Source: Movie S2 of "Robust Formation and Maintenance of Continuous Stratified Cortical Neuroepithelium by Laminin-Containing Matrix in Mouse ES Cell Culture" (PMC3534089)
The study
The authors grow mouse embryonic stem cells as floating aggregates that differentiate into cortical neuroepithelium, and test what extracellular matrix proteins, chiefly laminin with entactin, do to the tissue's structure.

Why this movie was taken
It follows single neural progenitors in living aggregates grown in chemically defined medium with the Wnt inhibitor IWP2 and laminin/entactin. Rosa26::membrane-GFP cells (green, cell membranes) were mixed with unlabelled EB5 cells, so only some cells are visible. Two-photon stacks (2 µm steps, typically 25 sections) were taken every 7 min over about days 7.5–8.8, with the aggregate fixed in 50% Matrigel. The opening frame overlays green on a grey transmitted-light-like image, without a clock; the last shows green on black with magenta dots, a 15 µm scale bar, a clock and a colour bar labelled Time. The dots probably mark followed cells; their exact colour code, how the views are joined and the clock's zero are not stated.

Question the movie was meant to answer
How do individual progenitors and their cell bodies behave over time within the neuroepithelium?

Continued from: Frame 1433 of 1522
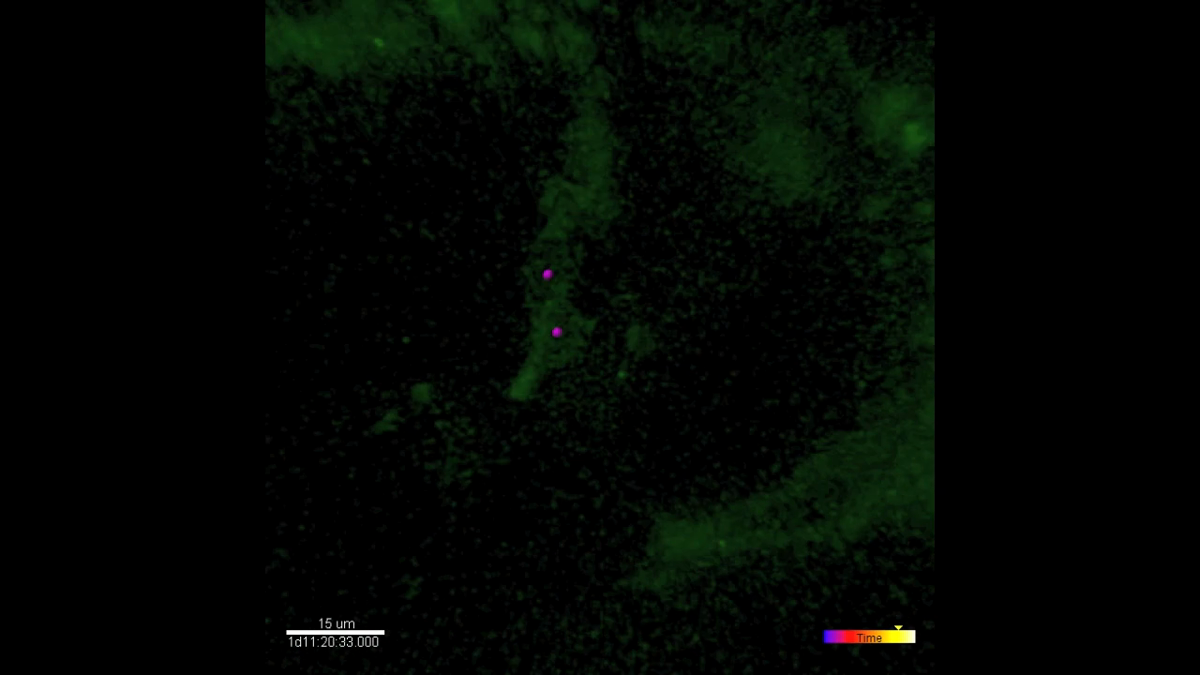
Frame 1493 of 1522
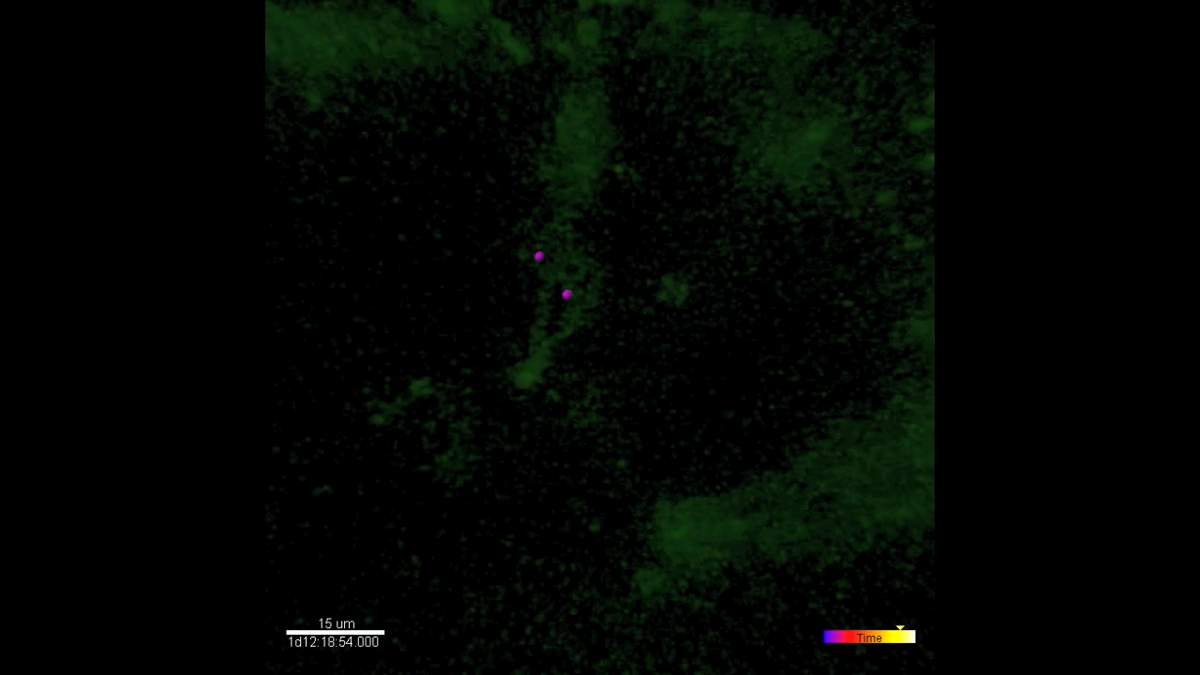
B2's daughters continue the slow, uneven basal phase, with their cell bodies coming to lie partly abreast. Over 58 minutes the lower daughter rises from about 12 to 16 µm from the lumen (roughly 0.06 µm/min). The upper one makes almost no net progress: its distance falls from about 20 to 16 µm by 35h35 and returns to about 21 µm. Part of that dip arises because the shared foot itself shifts almost 2 µm basally, so it is weak evidence for a true reversal, but the cell is clearly not on a steady, directed run. Jostling by its sister and other neighbours could explain this, as in the passive ascent proposed for embryonic cortex, although the weak membrane signal makes each position uncertain by a few micrometres.

As the bodies leave the apical zone, the stalk resolves into two fine strands meeting at one widened foot. These are probably the sisters' separate apical processes, though they could be the two edges of one cell. Retained apical attachment would suit two progenitors, but about two and a half hours after division, fate cannot be judged. A thin, dim stretch now separates the pair from the basal cell bodies; their own basal processes remain unresolved.

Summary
This ES-cell-derived neuroepithelium works like embryonic cortex: progenitors span from the lumen toward the neuronal layer, and their cell bodies shuttle within that length. Membrane-GFP shows cell shape, so nuclear position and cycle phase are inferred. At 8h33 progenitors A and B sit about 30 and just over 40 µm from the lumen. A's body slides apically at about 0.5 µm/min, rounds up by about 9h30 and divides at the lumen within about 15 minutes. B starts down near 10h28, rounds up by 12h16 and divides between 12h23 and 12h37 by the authors' marks. After each division one daughter probably regrows a basal process. Both pairs rise slowly and unevenly, and by 19h28 A's lie near 44 µm and B's near 25 µm. After a 13-hour gap, B2 is about 21 µm from the lumen at 32h27, descends, and has divided there by 33h54. Its daughters again drift basally until 36h19, above a shared, slightly widened foot on the lumen.

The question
The movie answers this largely for the cells it follows. Progenitors remain elongated, move their cell bodies quickly to the lumen, divide there, and return basally about three to ten times more slowly: interkinetic nuclear migration. Cleavage is roughly perpendicular to the border in A and B2; B's daughters appear stacked, so its plane cannot be read. Frames 337–513 show the cycle best for A; frames 513–857 show it for B, and frames 1201–1493 show B2 repeating it, so at least one daughter cycles again. A neighbouring column also carries apical mitoses, with two daughters resolved at 11h11. B2's identity across the gap rests on the authors' tracking. The fates of A1, A2, B1 and B2's daughters are unknown. Few cells are followed, none without laminin/entactin, so the movie cannot show that the matrix causes this behaviour.

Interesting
First, the basal return is slow and can reverse: A's outer daughter slips back about 5 µm while B rounds and divides, then climbs again. This could mean passive displacement by neighbours. I am moderately confident of the slowness and the slip, less of the cause, because A's daughters rose before B descended. Elastic recoil of the tissue around a mitotic cell, described in cortex (PMC5931692), could give the first push. Blocking S-phase locally, or laser-ablating descending neighbours, would test crowding.

Second, basal-process handling repeats. A and B2 keep a basal process through mitosis, one daughter stays under it, and its sister grows a new strand within about half an hour; a similar strand grows after B's division. The daughter under the old process leads the ascent after A's and B2's divisions, as in mouse cortex (PMC4309187), whereas early human neuroepithelial cells retract the process and both daughters regrow one (PMC5290330). Unequal inheritance might bias fate, or regrowth might restore progenitor shape. Confidence is moderate, because signals overlap and B's strand cannot be assigned to one daughter. Sparse single-cell labelling, followed by Pax6 and Tbr2 staining of tracked sisters, would test it.

Third, B2's cycle lasts about 21 hours, longer than the roughly 8–18 hours reported for mouse cortex (18.0 h at E14.5, PMC6249377). IWP2, culture maturation or two-photon exposure could slow it. The interval is fairly secure if the tracking is right, but it is one cell. FUCCI reporters and cumulative EdU labelling, with and without IWP2 and imaging, would separate these.

